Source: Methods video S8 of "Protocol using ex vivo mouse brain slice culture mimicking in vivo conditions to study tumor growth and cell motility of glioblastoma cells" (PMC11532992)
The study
The authors cut fresh mouse brains into 400 µm coronal slices, culture them on transwell membranes at an air-liquid interface, and inject fluorescently labelled human glioblastoma cells in extracellular matrix gel into the cortex above the corpus callosum. They follow tumor growth and cell motility for up to ten days.

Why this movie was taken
It is one of a set of live-imaging movies of different tumor cell lines, used to illustrate single-cell movement tracking. Green is the fluorescent label (GFP in the authors' models) carried by the tumor cells; the brain tissue is unlabelled but can autofluoresce. Single panel, green channel. The paper says IncuCyte imaging. Its general protocol takes pictures every 2 h for 24 h with a 4x objective at the end of culture, but the interval, magnification, culture day and exact cell line are not stated for this file, and no clock or scale bar is visible in the frames supplied. No treatment is stated.

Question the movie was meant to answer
Do individual labelled tumor cells change position over time in the brain slice, and if so, how much and in which direction?

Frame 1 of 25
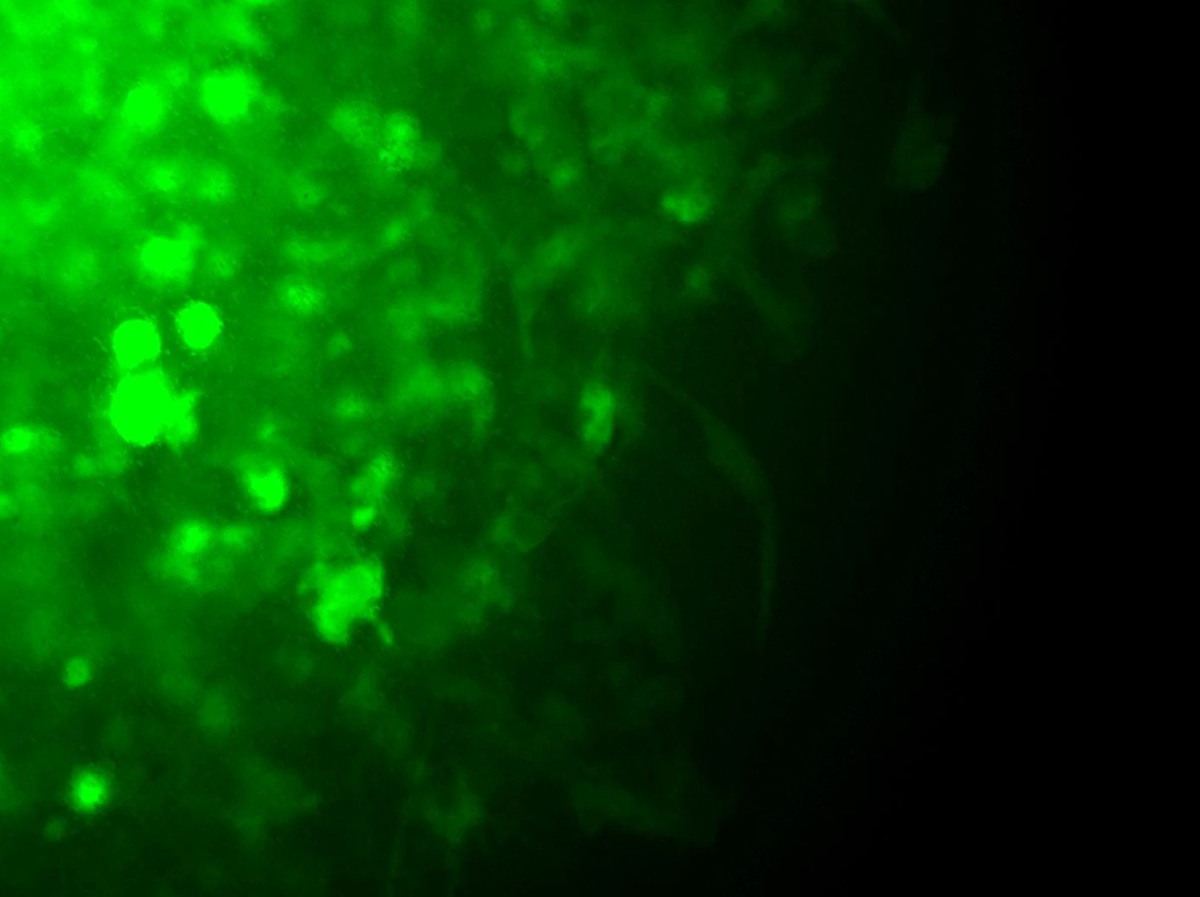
Human glioblastoma cells carrying GFP sit in a living mouse brain slice as a crowded tumor deposit that thins into an outlying zone of scattered cells. The label is densest in one part of the tissue, where cells at several depths blur into a shared glow, and it fades toward a side with no visible labelled cells, although uneven illumination could exaggerate that boundary.

The slice keeps neurons, glia, vessels and matrix in place but unlabelled. In other work, glioblastoma cells invade such tissue by extending a leading process, gripping matrix, vessels or axon tracts, and pulling the nucleus forward with actomyosin contraction. The time series will show whether individual cells here do this, how far they go and in which direction.

At this moment the cells differ in shape. Several very bright cells near the dense region are round, some touching; they may be poorly attached, preparing to divide or dying, and one frame cannot separate these. Another bright cell or small clump has a ragged outline with a short projection, suggesting active protrusion. Toward the sparse side, a faint spindle-shaped cell tapers into long, curved processes, a form that fits a migrating cell following a structure, but movement is not yet shown.

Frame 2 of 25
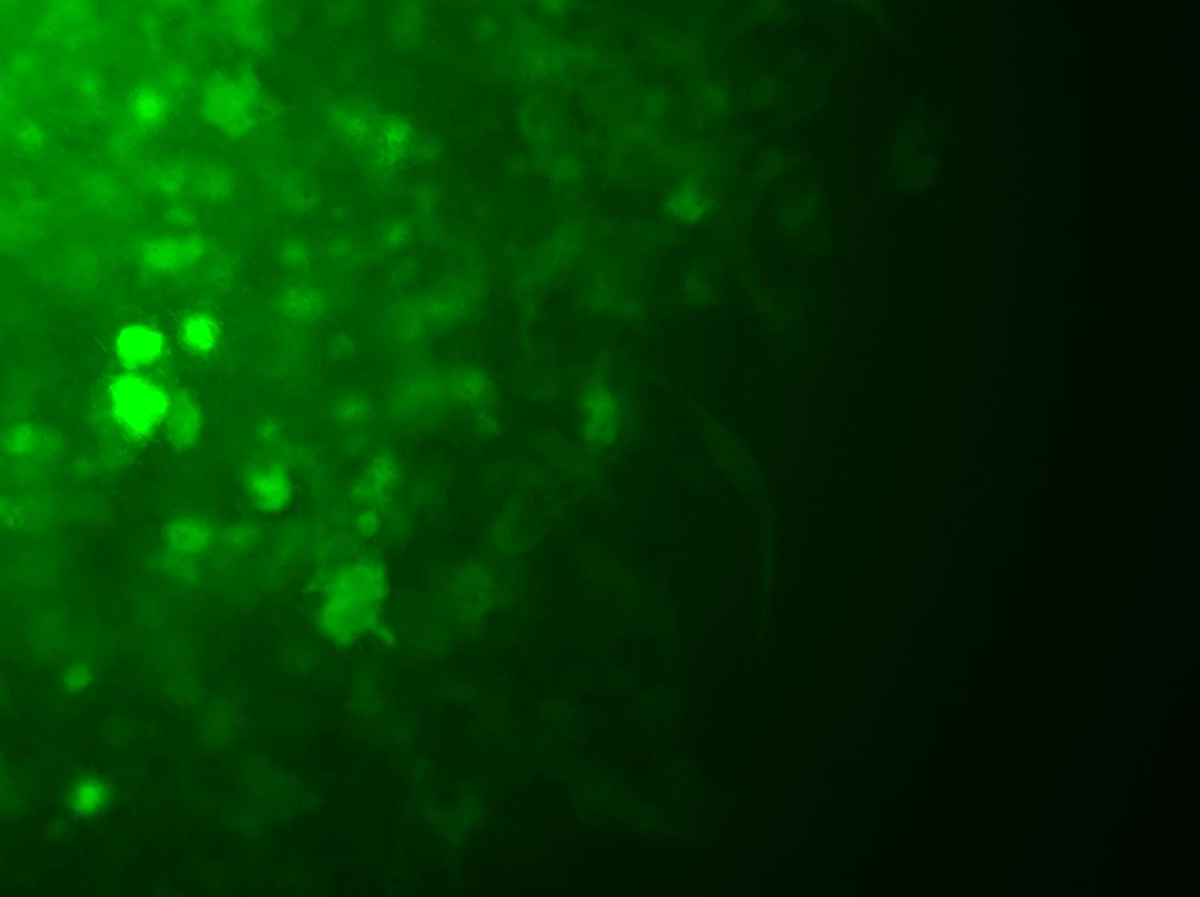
Some tumor cells are reshaping while staying in place, which suggests that cortical tension and adhesion are changing before any net migration. Near the dense deposit, a cell that was compact and round is now broader and angular, with short pointed extensions. It has probably spread and regained grip on its surroundings. The largest round cell has also become angular, and its ragged neighbor is now a separate smooth oval, although lower saturation may simply be revealing their edges. No division into daughters is visible.

The deposit looks dimmer and the cell-free side brighter because the whole picture is shown at lower contrast from this frame on; the two frames otherwise match closely in relative brightness, so nothing here points to loss of GFP, cell thinning or cell death.

The cell or clump with the short projection keeps it, and the outlying spindle cell holds its curved course. The small displacements of many cells run largely the same way, so tissue or stage drift explains them better than individual migration.

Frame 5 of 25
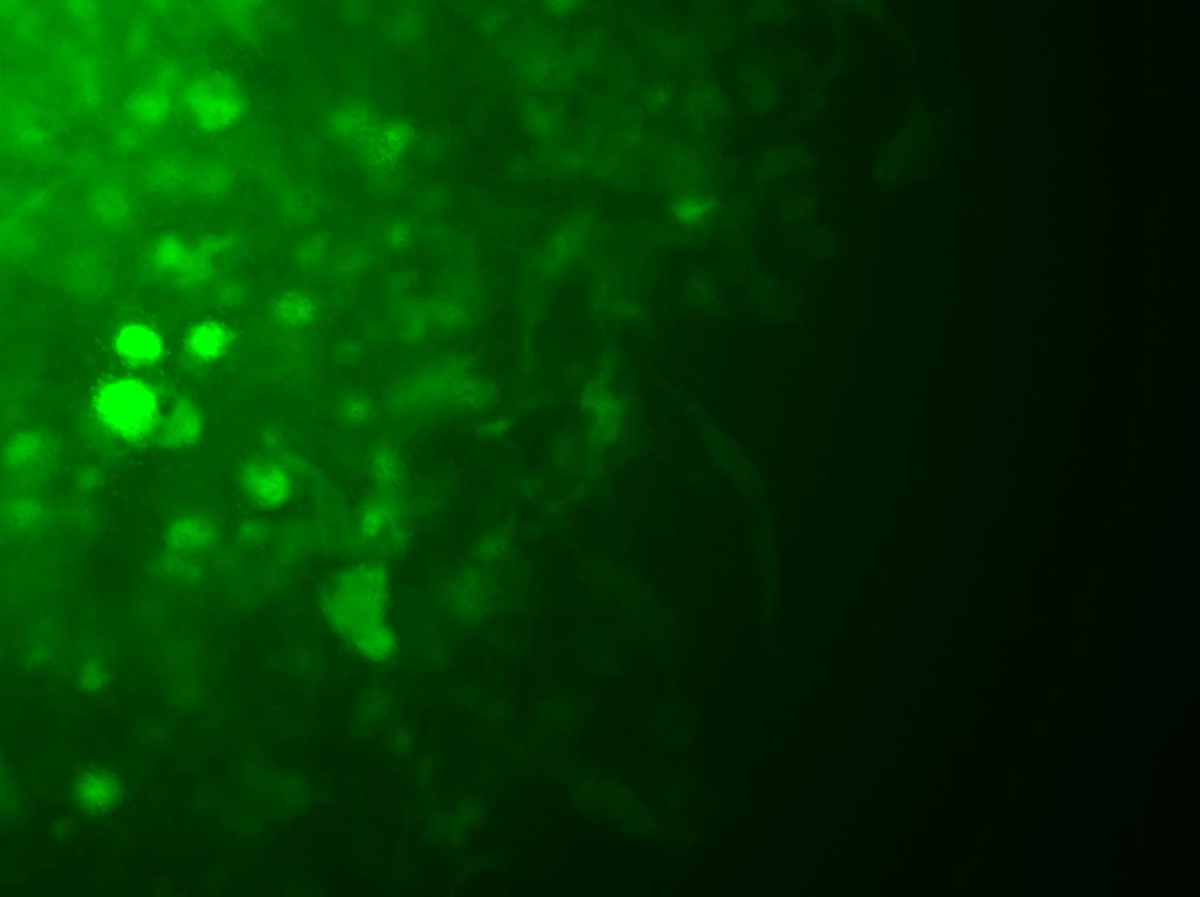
The tumor cells are now changing shape and position independently, so tissue or stage drift can no longer account for all the motion. The largest bright cell shifts slightly away from its oval neighbor and rounds up, while a smaller bright cell beside it moves the opposite way and gains a short point; the outlying spindle cell hardly moves. These displacements are about a cell width or less, and no cell has yet travelled far.

Protrusions turn over faster than cell bodies advance. Above the bright group, a cell extends an arm, loses it and shows a forked outline again, probably actin-driven probing of the tissue. The cell or clump with the thin projection replaces it with a blunt lobe, suggesting cytoplasm is entering that side. Near the deposit, the cell that had flattened rounds up again, so its spreading was reversible; weakened adhesion or higher cortical tension could explain this. At the sparse edge, a faint cell lengthens, perhaps polarizing. No division is visible.

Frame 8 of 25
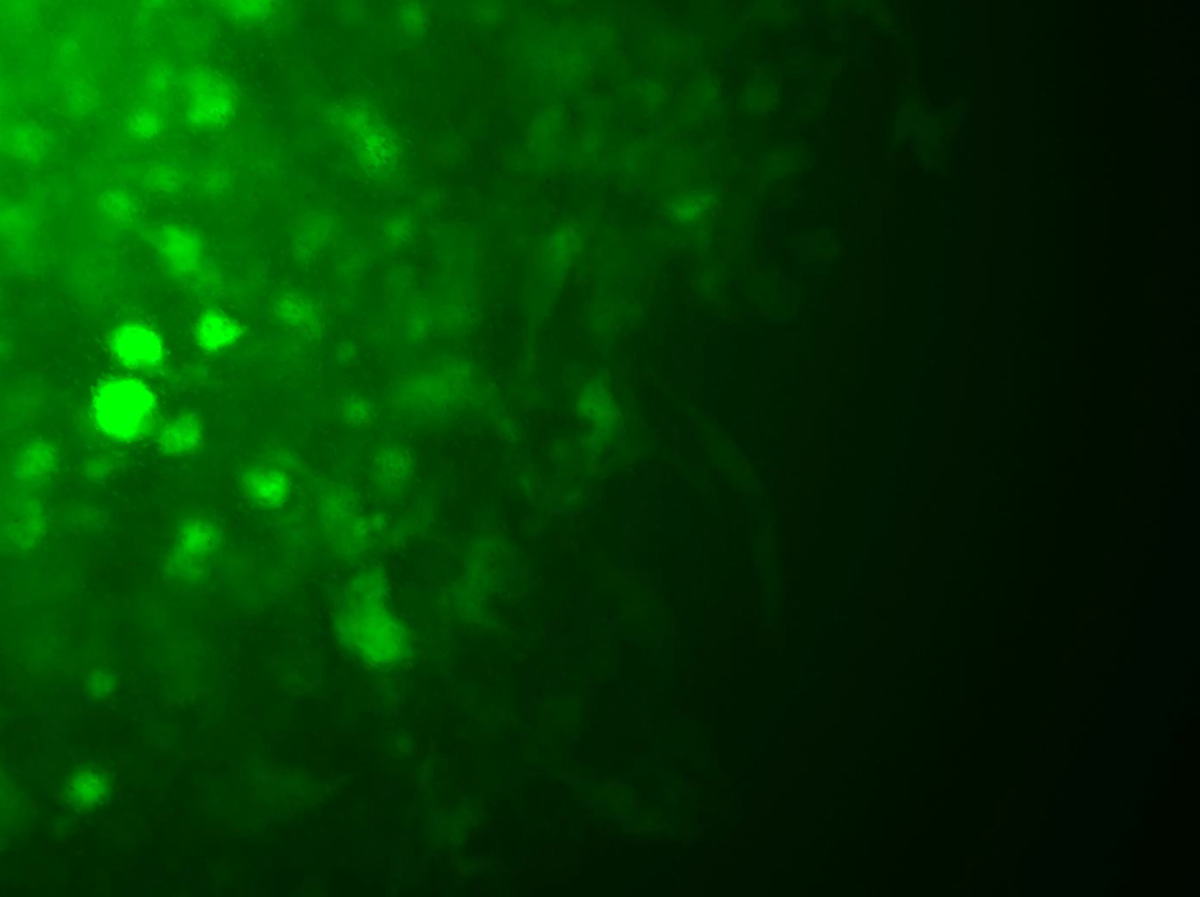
Several tumor cells now show a repeated extend-and-fill pattern, so some probing is becoming small body movement. The large cell or clump whose blunt lobe appeared earlier sends a short point from that end, then withdraws it as the lobe broadens and the opposite end narrows and dims. Its mass has shifted toward the lobe, supporting the earlier guess about cytoplasm entering there, probably driven by rear contraction. The small bright cell loses its point, makes a new one on the same side, and its body edges that way, a sign of persistent polarity.

Not all protrusions lead to movement. The forked cell above withdraws its arm and becomes compact. The faint cell at the sparse edge changes from elongated to several-pointed, which weakens the suggestion that it was settling on one axis.

The largest cell stays round and nearly fixed while its neighbor shrinks in outline and pulls away, so their contact is loosening. The outlying spindle cell holds its course. No division or long-distance migration is visible.

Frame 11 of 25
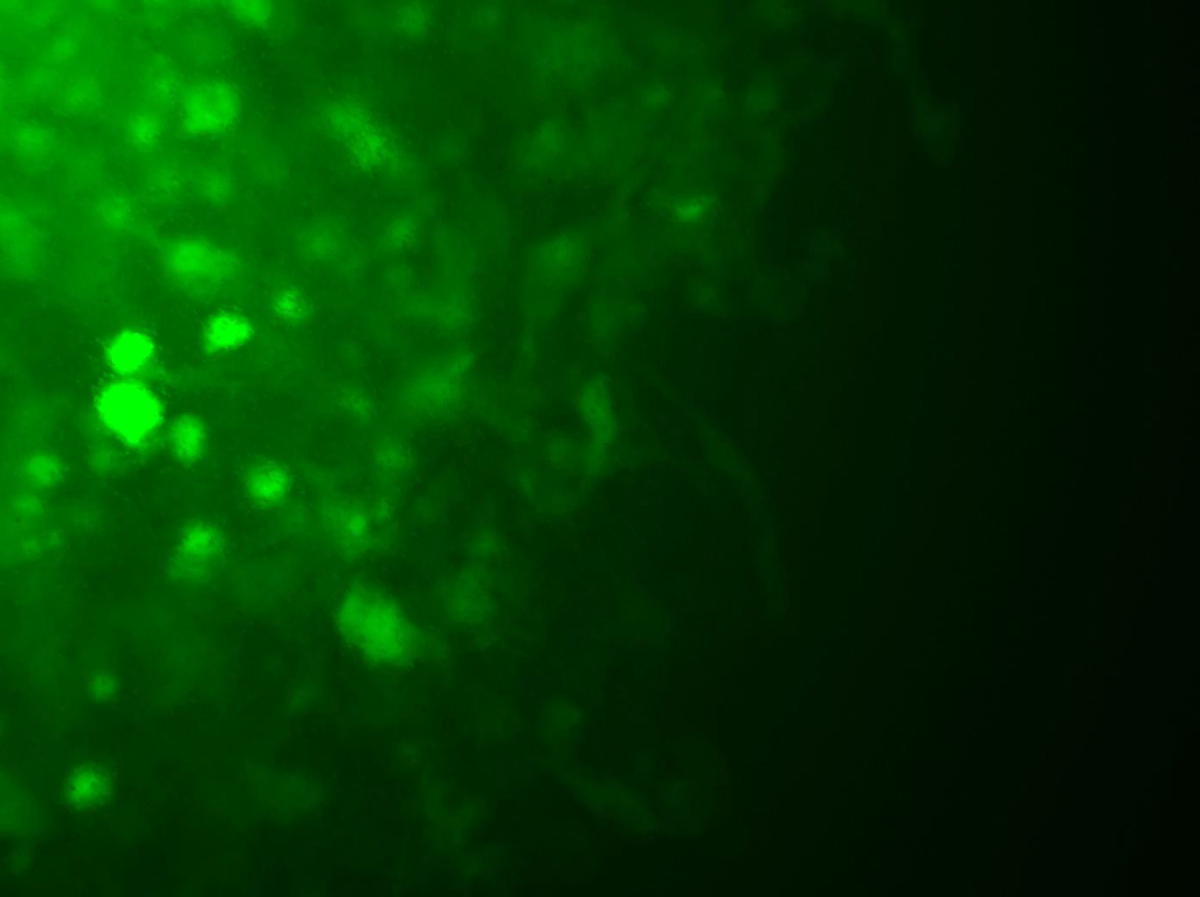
Contraction and renewed polarization are now turning into short body shifts in a few tumor cells. The large cell or clump that had been filling its lobe has drawn in its narrow end and become compact, which fits the rear contraction proposed earlier. Above the bright group, the once-forked cell stays compact, then stretches a broad lobe toward the sparse side with a thin process trailing behind. This late advance is larger than the drift shared with its neighbors.

The small bright cell withdraws its point, but its body ends about a quarter of a cell width further along the same side, then elongates again, so this protrusion was followed by a small real step. The bright oval cell on the other side of the largest cell closes most of the gap between them, while the dimmer neighbor stays apart; the largest cell also becomes pointed on the side away from the oval cell.

At the sparse edge, the several-pointed cell narrows into one elongated form with a long process toward the deposit, perhaps repolarizing after probing. The outlying spindle cell keeps its course, though the tip of its far process fades, from withdrawal or a change of depth. No division is visible.

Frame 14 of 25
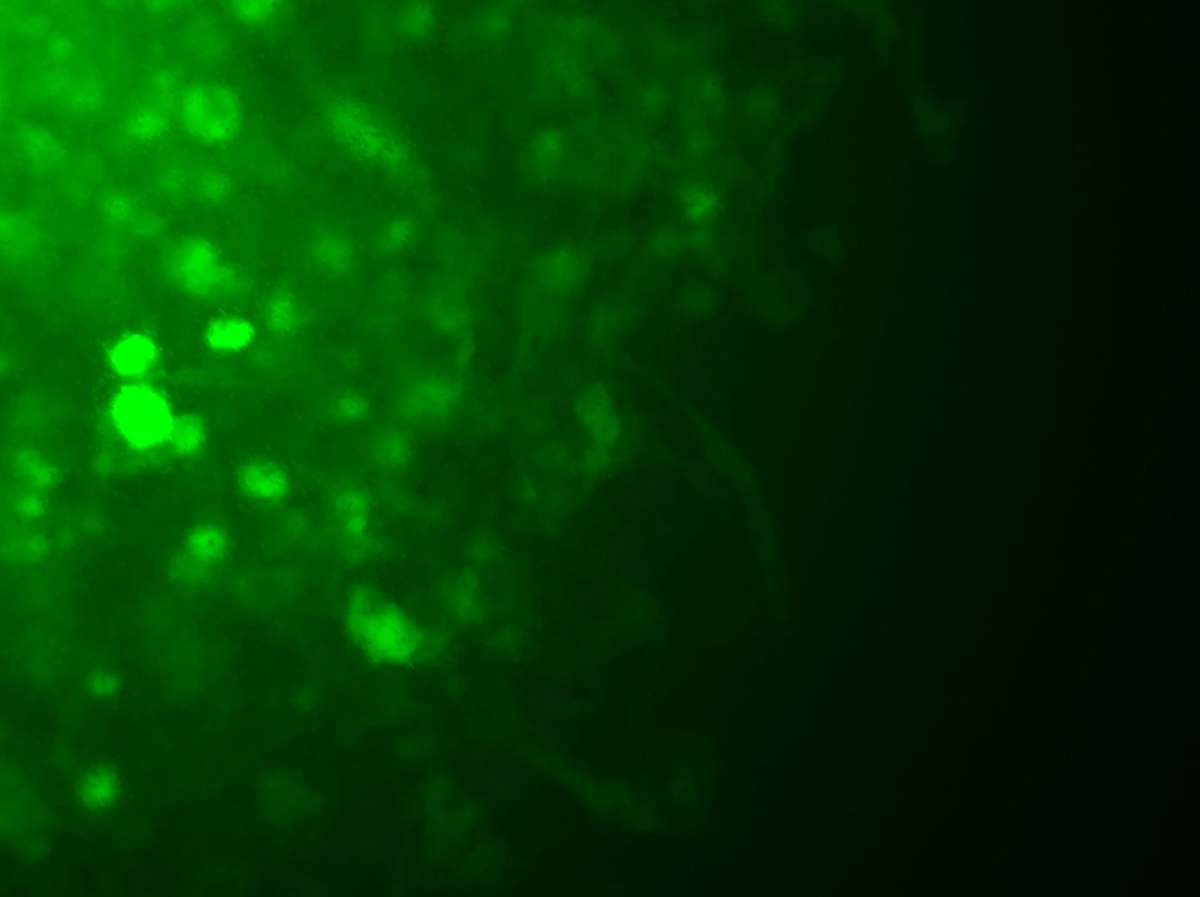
The largest tumor cell now makes the clearest independent move. It pushes a pointed lobe toward the dimmer cell beside it, then its body fills that space and rounds up until the two outlines meet. The neighbor moves little and the outlying spindle cell stays put, so tissue drift cannot account for the contact. Protrusion followed by cortical contraction fits this order, but adhesion is unproven because cells at different depths can overlap in projection. A narrow gap separates the largest cell from its oval partner again, so that contact remains changeable.

The once-forked cell withdraws its long lobe and ends compact with only a short bulge; the advance I noted was mostly shape change. The small bright cell rounds up, then lengthens again nearly in place, with no daughters separating. The large cell or clump creeps slightly toward the sparse side, with a notch in its outline, and an elongated cell in the deposit stretches further the same way. Movement remains local, around half a cell width at most.

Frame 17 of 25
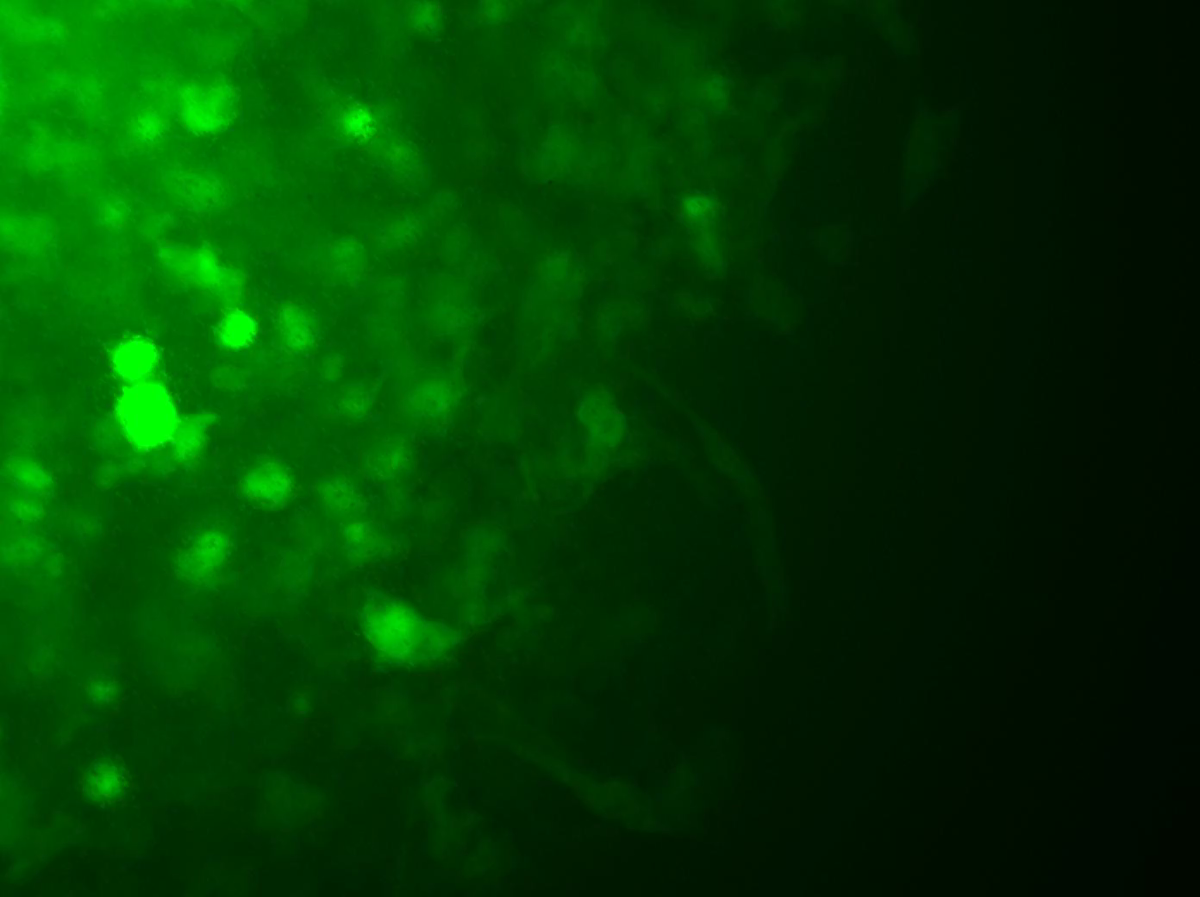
Polarized extension is now carrying one tumor body toward the sparse side. The large cell or clump draws in its trailing lobe as a tapered process lengthens ahead, and its bright mass follows by about a quarter of its width, more than its neighbors' slight shared drift. This order fits front protrusion with rear contraction, and the direction matches its earlier creep. A fainter cell beside the small bright one lengthens and also shifts by about half a cell width, so it is moving independently.

Elsewhere the cells mostly reshape. The dimmer cell against the largest one grows a point away from the contact while its body stays; contact may be biasing where it protrudes, but chance probing is equally possible. The largest and the bright oval cell now meet at their outlines, though saturated signal could bridge a narrow space. The once-forked cell spreads again, then stretches toward the small bright cell, which rounds up without dividing. In the deposit, signal from the elongated cell gathers into a compact spot at its end away from the sparse side, with a fainter body left at the other end; contraction or a second cell coming into focus could explain this. The outlying spindle cell stays put.

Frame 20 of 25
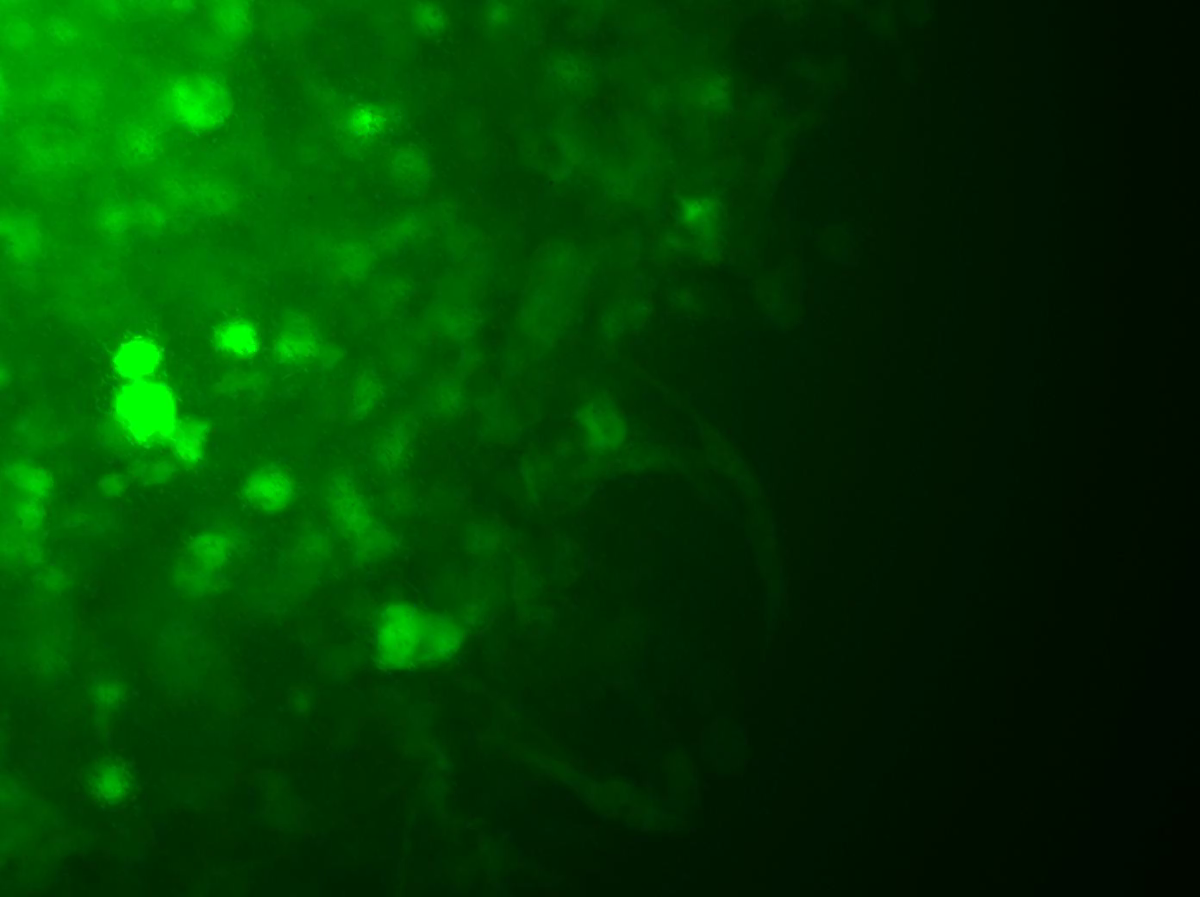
The most abrupt change is the loss of two tumor cells in separate intervals. Just after stretching toward the small bright cell, the once-forked cell vanishes within one interval; two frames later the faint cell beyond the sparse edge vanishes too. Neither is back by this frame. They may have moved out of focus, detached or ruptured; no bright fragments remain to favor death, and other cells stay sharp, so the whole field did not lose focus. The small bright cell shifts slightly away from the vacated space, while its fainter neighbor continues its own advance by over a third of a cell width.

The large cell or clump loses its tapered process while its rear edge advances and its front barely moves, fitting rear contraction into a stalled front. A notch now separates the bright rear body from a smaller, dimmer front lobe, so it may be two cells. The dimmer cell beside the largest one lengthens its point, then retracts it, so that polarity was transient.

In the deposit, the fainter body beside the compact spot is now round and separate, so the "elongated cell" was more likely two overlapping cells, though an unseen division is possible. A faint band from a sparse-edge cell to the outlying spindle cell brightens, probably a thickening cell process. The spindle cell itself keeps its course.

